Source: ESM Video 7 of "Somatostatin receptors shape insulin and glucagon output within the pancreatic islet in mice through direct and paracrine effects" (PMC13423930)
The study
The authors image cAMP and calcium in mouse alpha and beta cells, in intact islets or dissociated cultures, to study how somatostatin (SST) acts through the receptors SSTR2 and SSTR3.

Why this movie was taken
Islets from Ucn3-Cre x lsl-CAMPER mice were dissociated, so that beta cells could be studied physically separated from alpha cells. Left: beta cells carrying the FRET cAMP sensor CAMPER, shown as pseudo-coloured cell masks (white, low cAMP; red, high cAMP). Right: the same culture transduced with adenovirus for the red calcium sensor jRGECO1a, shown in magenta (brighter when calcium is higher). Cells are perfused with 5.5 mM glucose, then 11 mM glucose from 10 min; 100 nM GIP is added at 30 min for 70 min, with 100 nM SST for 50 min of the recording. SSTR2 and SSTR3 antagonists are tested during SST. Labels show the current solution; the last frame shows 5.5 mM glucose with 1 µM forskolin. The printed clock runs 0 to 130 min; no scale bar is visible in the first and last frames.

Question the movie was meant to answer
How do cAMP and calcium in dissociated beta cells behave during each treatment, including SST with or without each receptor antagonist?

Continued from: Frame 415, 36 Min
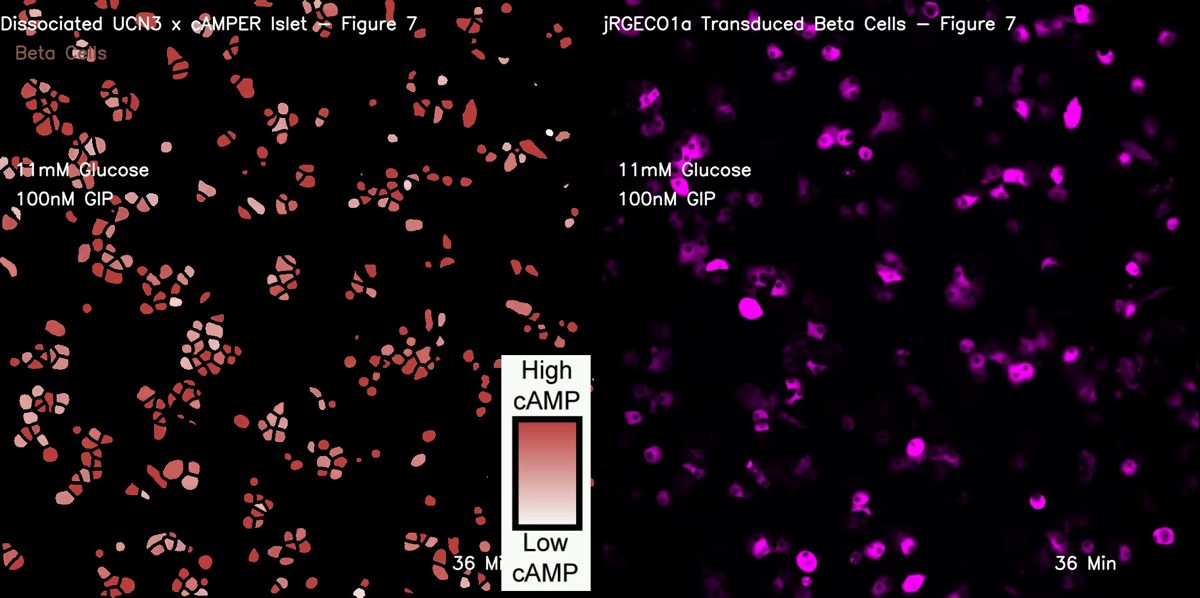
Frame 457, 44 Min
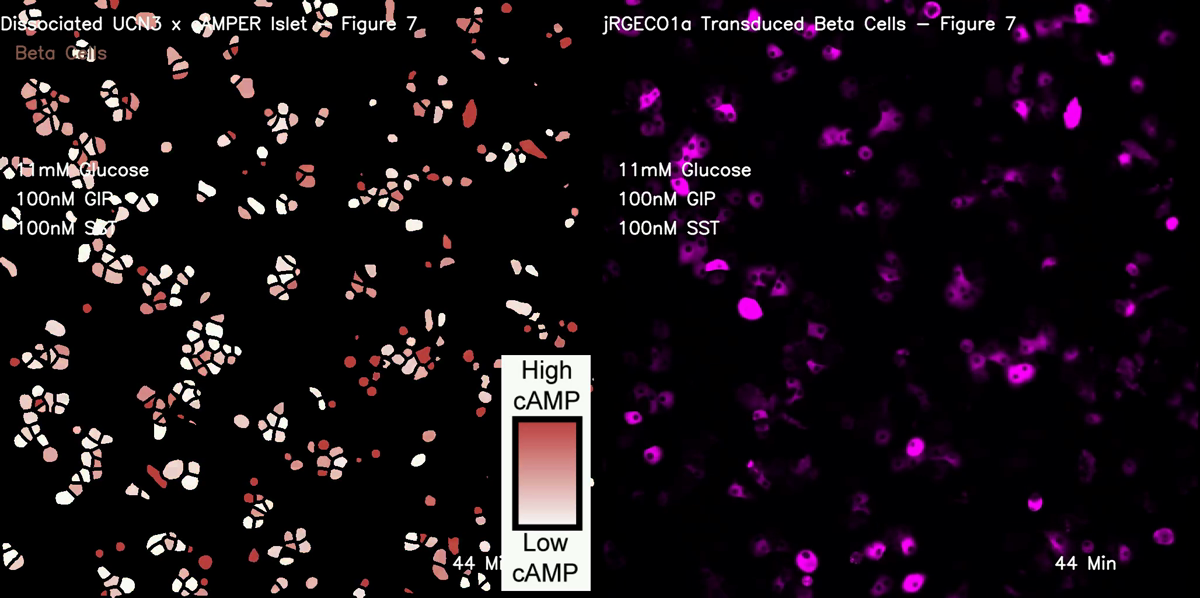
Somatostatin is now overriding GIP's cAMP signal in most beta cells, although GIP remains in the bath. CAMPER held fairly high until SST was added near 42 min. By 44 min it has fallen steeply in nearly every cluster, many cells reaching the scale's floor and others staying intermediate. SST receptors, probably through Gi, are inhibiting the cyclase that GIP drives while phosphodiesterases clear existing cAMP. With beta cells dispersed and perfused, a direct action is the likeliest explanation. Scattered small cells and two elongated cells stay high; similar cells read high before GIP, so they may not report cAMP reliably.

Calcium kept cycling locally until SST arrived, then dips across the population. Mean jRGECO1a falls by nearly a fifth within two minutes, more than in any two-minute span of the previous twenty, and touching and separate groups share it, including a chain and a rosette that were bright at 42 min. A chance overlap of oscillation troughs is therefore unlikely. SST probably hyperpolarises the cells: in mouse beta cells Gi/o receptors are reported to do so by stimulating the sodium-potassium ATPase [PMC9617941], and potassium channels have also been proposed. Yet one cluster brightens over the same interval and other cells stay bright, so suppression is only partial.

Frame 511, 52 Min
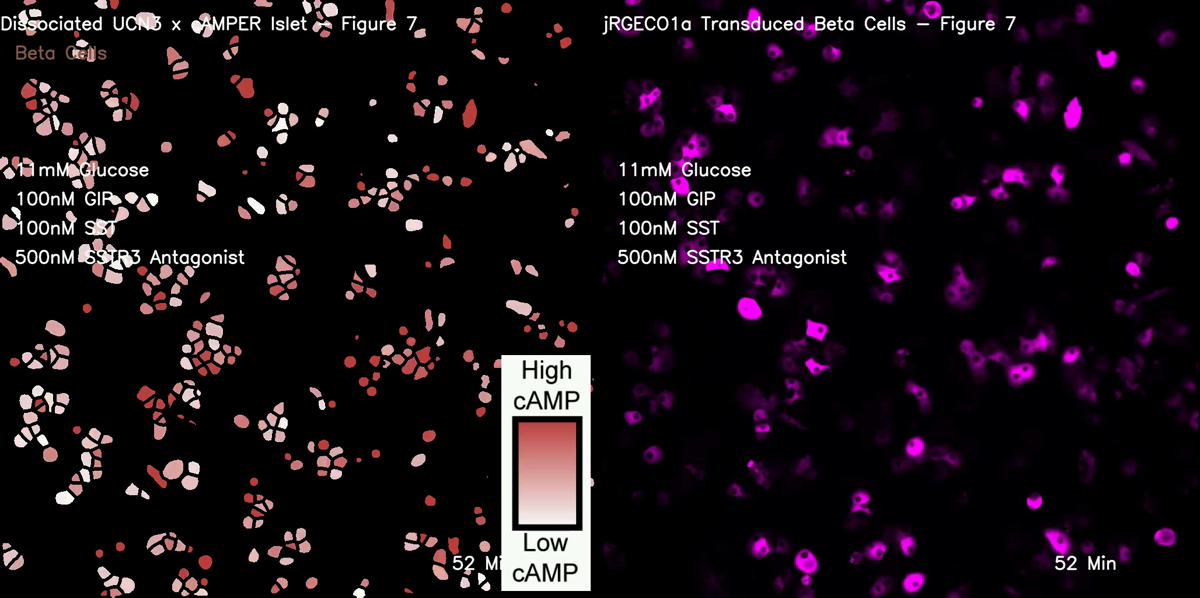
The beta cells are starting to regain cAMP as the SSTR3 antagonist enters the bath, with GIP and SST still present. Under SST alone CAMPER bottoms near 44 min, recovers slightly by 46 and then holds low to intermediate in most clusters. From about 52 min a wider, partial rise appears in several rosettes, including separate ones. The antagonist is probably blocking SSTR3 and easing Gi inhibition of the cyclase that GIP drives. The steady level before it makes slow escape from SST through receptor desensitisation a weaker explanation.

SST's hold on calcium loosens sooner. The shared dip lasts until about 45 min, then pulsing recovers by 47 to a mean level roughly a tenth below that before SST. The four-cornered cell and its neighbour fire at 44, 48 and 52 min, about every 4 min instead of every 3 under GIP alone, while a nearby cluster keeps a different schedule. In mouse islets SST is known to slow calcium oscillations [PMC9617941], which fits. In these cells SST thus suppresses calcium briefly and partly, while its effect on cAMP lasts. By 52 min calcium is climbing in many groups as cAMP rises.

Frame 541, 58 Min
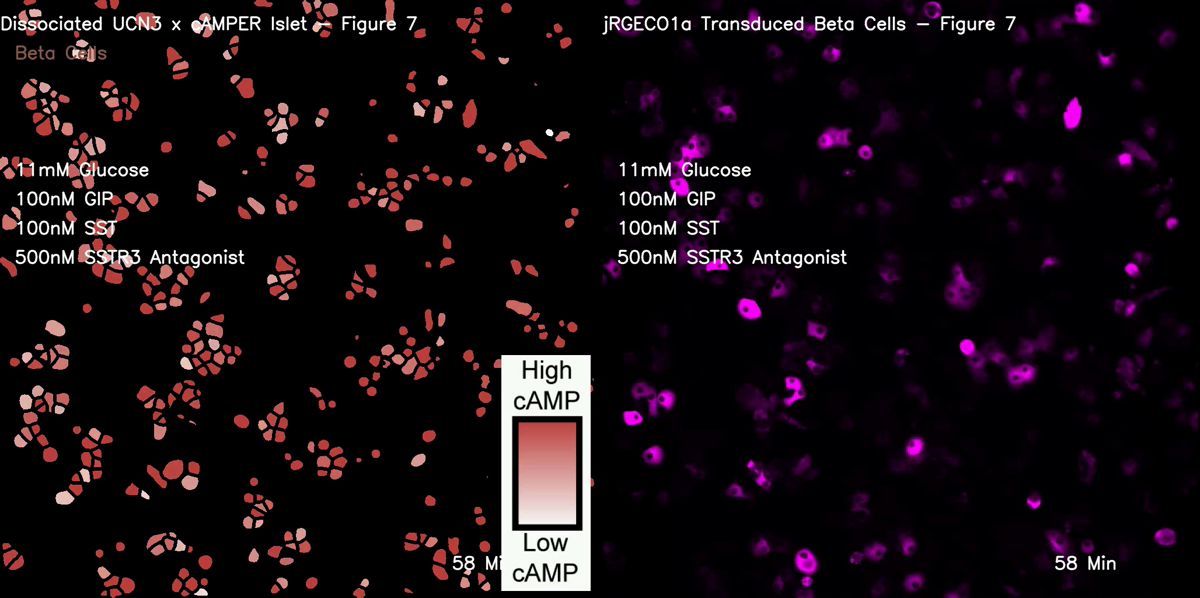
The beta cells regain all of GIP's cAMP signal although SST is still in the bath, so blocking SSTR3 is enough to lift the inhibition. CAMPER rises from low or intermediate to high in nearly every cluster within about two minutes of the antagonist's arrival, peaking near 54 min at or above its first level under GIP. That speed and shared onset make gradual receptor desensitisation much less likely. Adenylyl cyclase, still driven by GIP, is probably freed from Gi inhibition. From 55 min cAMP slips across many clusters, perhaps through phosphodiesterase activity or waning GIP drive.

Calcium surges with the cAMP. jRGECO1a rises together in about half of the responsive cells, touching and separate, and its mean peaks near 53 min about a quarter above its level under SST. The surge is brief: by 56 min most cells have dimmed and the mean is down by about a third. The four-cornered cell ends a long pulse at 54 min, then fires for little more than a minute from 56, and the curved cell, dim at 56, fires again at 57. Losing Gi signalling probably depolarised the cells together; in mouse islets cAMP and PKA restrain the sodium-potassium ATPase that SST activates [PMC9617941]. Since cAMP is still high as calcium falls, it cannot alone hold calcium up. An off-target antagonist effect is not excluded.

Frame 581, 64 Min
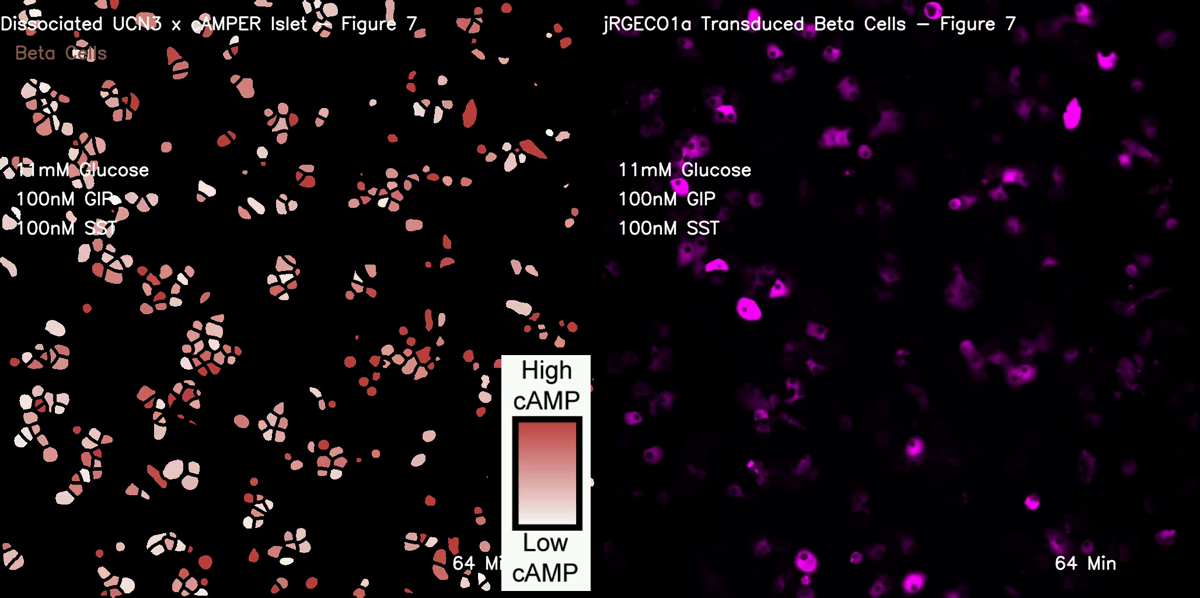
The beta cells come back partly under SST's control as the SSTR3 antagonist washes out. CAMPER declines slowly while the antagonist is still present but remains mostly high at 61 min. After the antagonist leaves the bath at 62 min it falls faster, reaching intermediate levels in most clusters by 64, well above those under SST alone at 44 min. SST is probably re-engaging SSTR3, so that Gi again restrains the cyclase GIP drives while phosphodiesterases clear cAMP; some antagonist may still be bound. This reversal further weakens receptor desensitisation as the cause of the earlier recovery. The slow decline beforehand suggests that GIP signalling is fading too. Scattered small cells stay high, as they have throughout.

Calcium pulses become short and fast while SSTR3 is blocked. The four-cornered cell and its neighbour fire at 58, 60, 61 and 62 min, each pulse lasting about a minute or less, where under SST they lasted two and came every four. Across the population the typical pulse shortens from about 1.7 to 0.7 min, while several groups instead fall silent near 60. Similarly high cAMP under GIP alone did not do this, so cAMP cannot be the only cause; changed calcium or potassium conductance, or an off-target drug effect, could contribute. By 64 min, with the antagonist gone, the four-cornered cell is dim and a triangular cell stays bright, so there is no shared calcium shutdown.

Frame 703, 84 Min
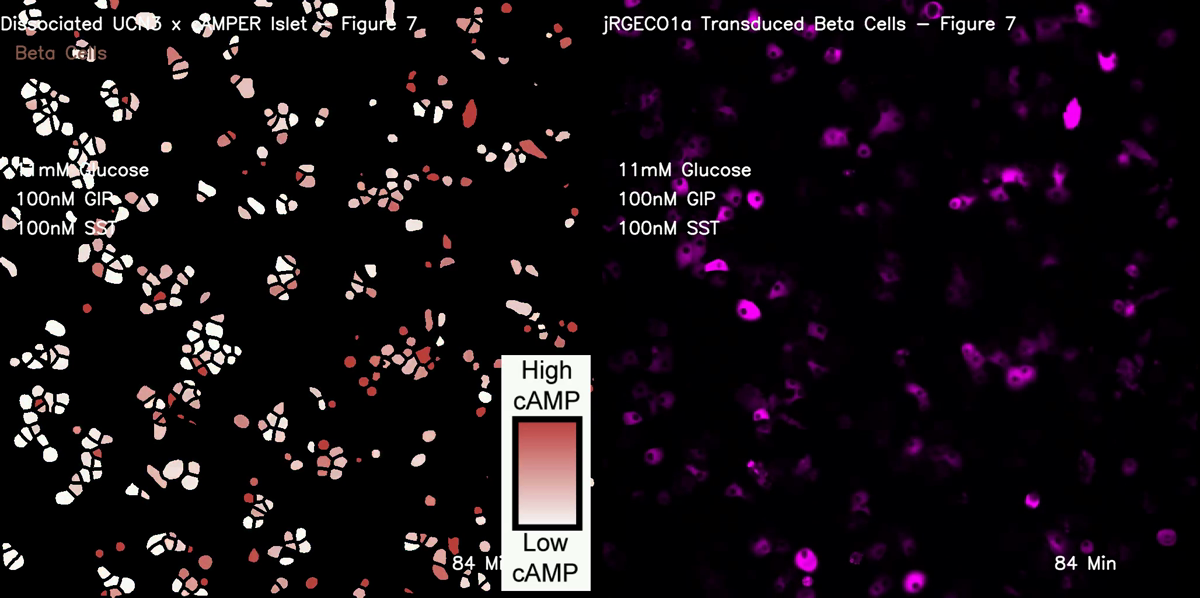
The beta cells gain no cAMP above their previous level when SSTR2 is blocked, which points to SSTR3 as the main receptor through which SST opposes GIP here. CAMPER stays intermediate in most clusters at 66 to 72 min. As the SSTR2 antagonist arrives it dips for about a minute and a half, returns to its earlier level by 75 to 77, then drifts down, whereas SSTR3 blockade restored high cAMP within about two minutes.

A smaller SSTR2 contribution is nevertheless likely enough to matter. When the antagonist leaves at 82 min, cAMP drops by about a third within roughly 90 seconds, much faster than the preceding drift, and nears the scale's floor in many clusters by 84. SSTR2 may therefore have been adding some restraint that its antagonist removed, partly hidden by waning GIP signalling; a disturbance from switching solutions could also contribute. Scattered small cells remain high.

Calcium returns to longer local pulses. The four-cornered cell and the curved cell pulse about every 4 min before, during and after the SSTR2 antagonist, often within half a minute of each other, so their pulsing owes nothing to that drug and again suggests partial coupling. Some groups silent since about 60 min resume by the mid-70s. No shared calcium change accompanies the antagonist's arrival or the later cAMP drop, so low cAMP does not prevent calcium activity.

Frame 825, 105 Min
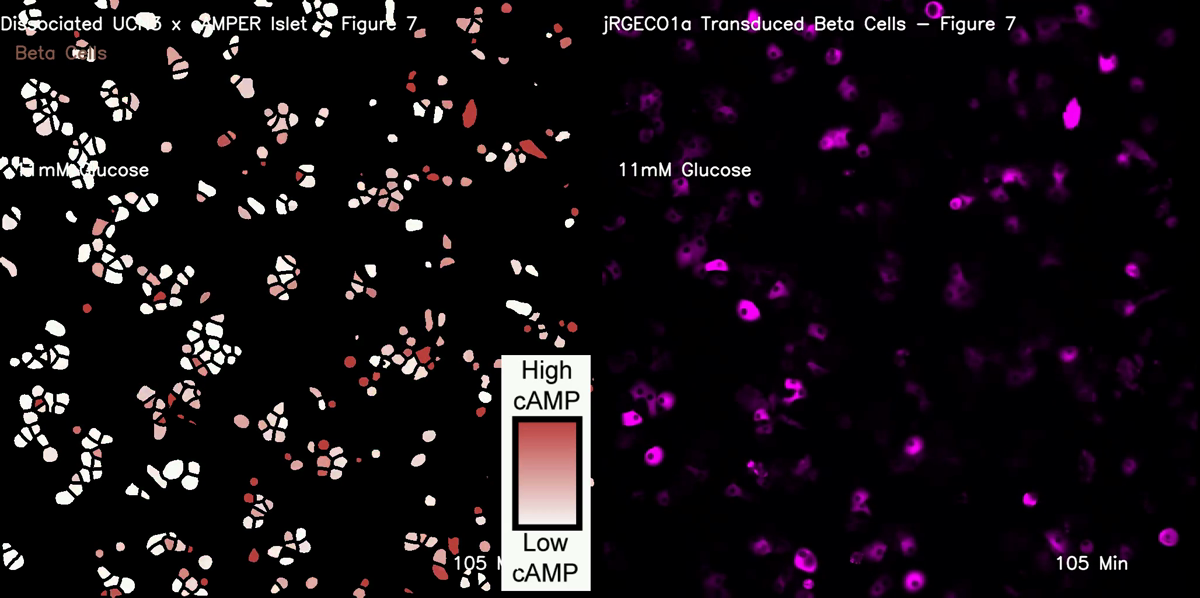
The beta cells regain some cAMP once SST leaves, then lose it again as GIP is withdrawn. CAMPER stays mostly low at 88 and 92 min with SST present. After SST is removed at 92 it begins to rise near 94, reaches a modest plateau in several rosettes by 96 and holds there until 102. GIP then leaves, and within about two minutes cAMP is low in most clusters. Relief from Gi inhibition probably lets GIP drive adenylyl cyclase again, until phosphodiesterases clear the cAMP. The rebound is clearly weaker than under SSTR3 blockade, perhaps because GIP receptors have desensitised, as prolonged agonist exposure can cause in islets [PMC11786100], or because SST clears slowly; the flat plateau gives slow clearance little support. Waning GIP drive would also have made an SSTR2 antagonist effect harder to see.

Calcium keeps its local rhythms and shows no rebound when SST leaves. The four-cornered cell keeps its roughly four-minute cycle, firing near 94, 98 and 102 min, with the curved cell following within about a minute. A separate small cluster is bright at 88 and 92, dims, and fires again at 105, without SST or GIP: glucose alone appears enough to sustain this activity.

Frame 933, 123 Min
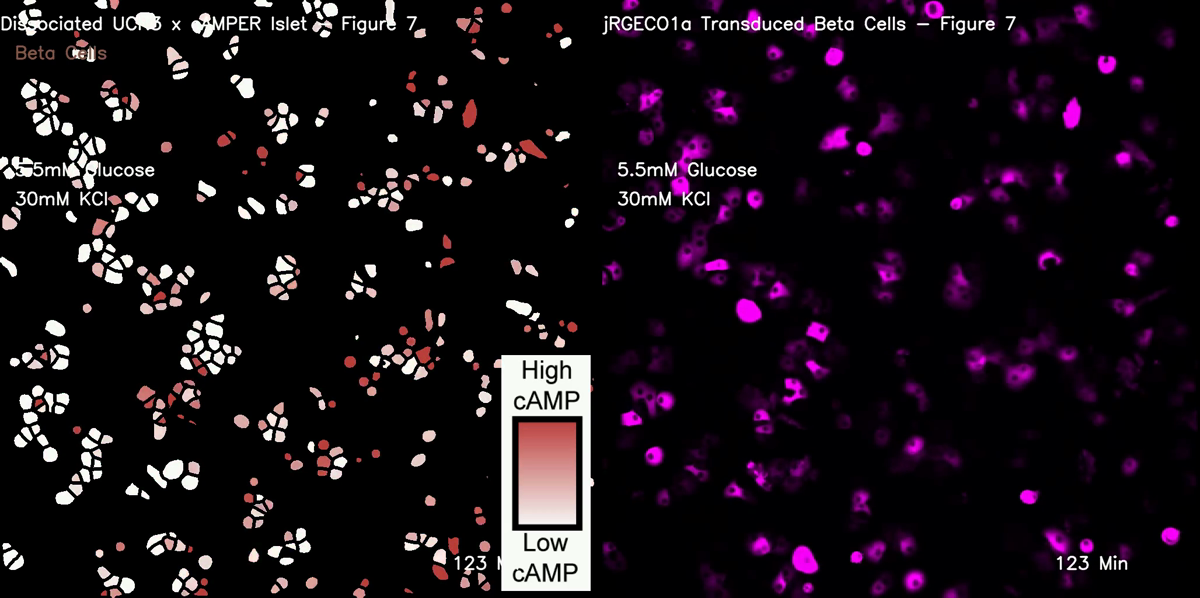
The beta cells now show a shared calcium rise because 30 mM KCl depolarises them directly, bypassing glucose metabolism and KATP closure. After the step to 5.5 mM glucose at 110 min, calcium falls unevenly: scattered cells still pulse, but most groups are dim by 120 min, as expected when KATP channels reopen. By 123 min, jRGECO1a has brightened in most visible groups, including cells that had dimmed, so they still have working sensor and probably functional voltage-gated calcium channels. KCl also overrides local timing: the four-cornered cell and its neighbour fire at 111 min while a curved cell nearby is dim, yet all three are bright at 123.

cAMP has not clearly risen with this calcium. CAMPER stays low in most clusters, while one rosette near the top reads slightly higher and another pales. Calcium has been high for less than a minute, however, so a slower effect through calcium-sensitive cyclases or phosphodiesterases is not excluded.

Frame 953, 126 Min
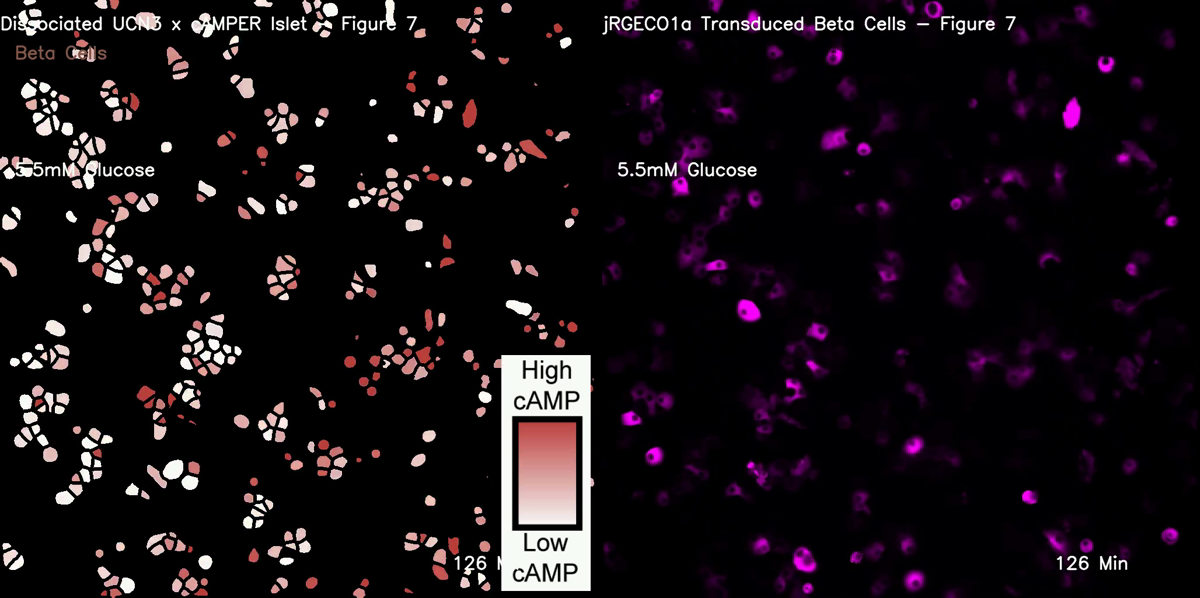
The beta cells lose their shared calcium rise as KCl washes out. jRGECO1a stays high in most groups while KCl is present, with slow fading in some, then drops across touching and separate cells alike by 126 min. Restored potassium balance probably repolarises the membranes and closes voltage-gated calcium channels, while pumps clear the calcium. The four-cornered cell and its neighbour dim together with distant groups, a synchrony imposed by the bath rather than by coupling.

cAMP follows the depolarisation with a delay. CAMPER climbs in most clusters from 123 to about 125 min, starting under a minute after calcium and peaking about two minutes after it. By 126 it has fallen back in several, including a rosette that had clearly risen, while others stay intermediate. Sustained calcium entry may stimulate calcium-sensitive adenylyl cyclases, with phosphodiesterases lowering cAMP afterwards. Yet the first glucose response raised jRGECO1a at least as high without any cAMP rise, so calcium alone may not explain it. The rise is weaker than GIP's first effect though similar to the rebound after SST, and a pH effect on the FRET sensor during depolarisation cannot be excluded.

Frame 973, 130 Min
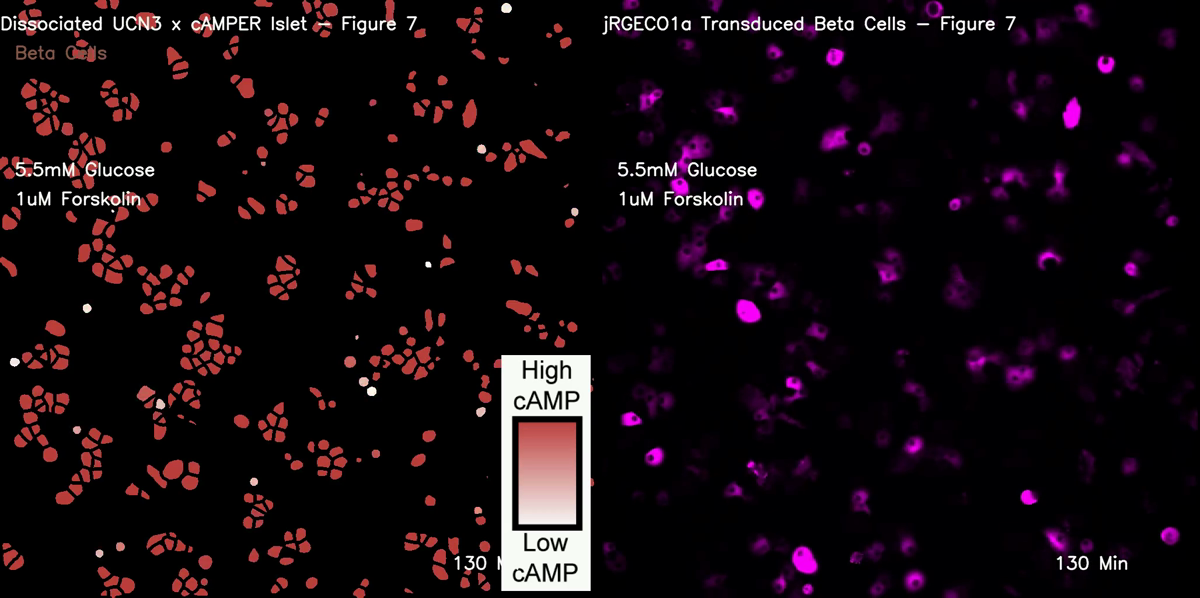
The beta cells raise cAMP almost in unison because forskolin activates adenylyl cyclase directly, bypassing GIP and SST receptors. CAMPER falls further until 127 min, then climbs from low to high across touching and separate cells within about a minute of forskolin's appearance. The cells therefore still have working cyclase and a responsive sensor, so the weaker cAMP rebound after SST did not reflect a general loss of either; reduced GIP receptor signalling remains possible. Most cells now reach the top of the scale, hiding further differences.

A minority of the scattered small cells, some of which read high for much of the recording, now read low against this shared rise, while most of the others stay high. Those that fall probably do not report cAMP reliably.

Calcium follows later and less uniformly. jRGECO1a keeps fading to about 128 min, then brightens in one angular cell and, by 129 to 130, in several separate groups, while others stay dim. Because cAMP rises first, PKA or Epac2 may be promoting excitability even at 5.5 mM glucose, although recovery after KCl or spontaneous firing could contribute.

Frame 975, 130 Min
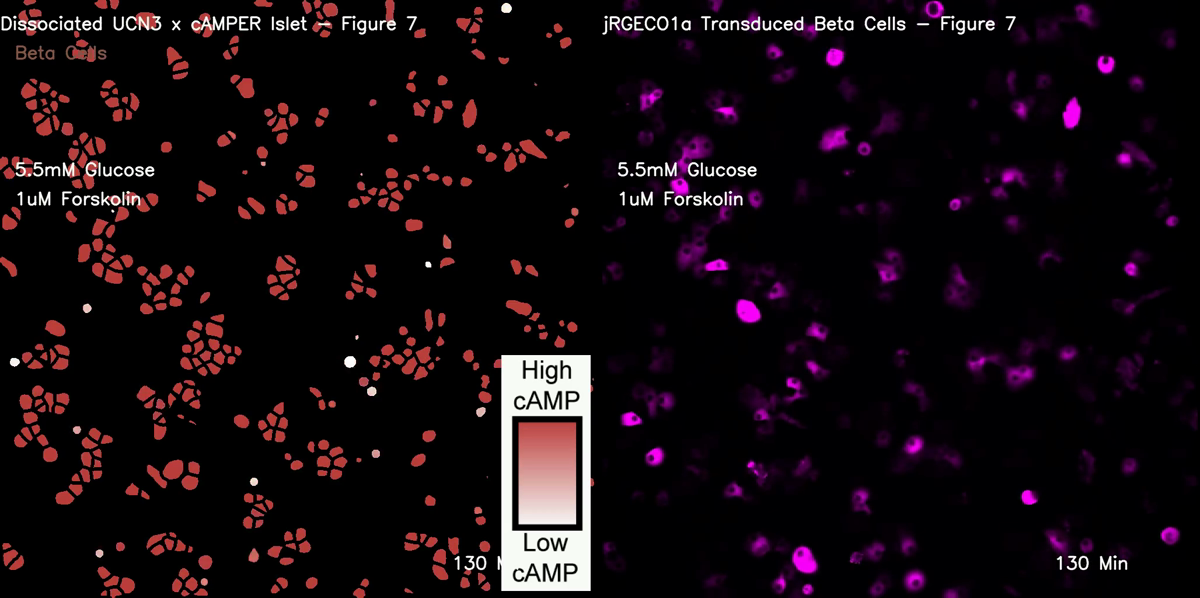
Forskolin keeps adenylyl cyclase driven, so CAMPER stays at the top of its scale in nearly every beta cell while calcium still comes and goes cell by cell. In less than a minute, jRGECO1a drops sharply in a crescent-shaped cell, an oval cell and a tall narrow group, all well separated. Most other bright cells hold steady and a few brighten slightly, so focus loss or bleaching is unlikely. These cells are probably repolarising and clearing calcium after brief pulses. Sustained high cAMP may make firing more likely, but it does not hold calcium up, just as under GIP.

A few pale cells in one cluster now reach high cAMP, completing the response there. A rounded cell beside another cluster instead falls to the floor, and small isolated cells shift both ways. Such cells may be dying or poorly measured, so they say little about forskolin.

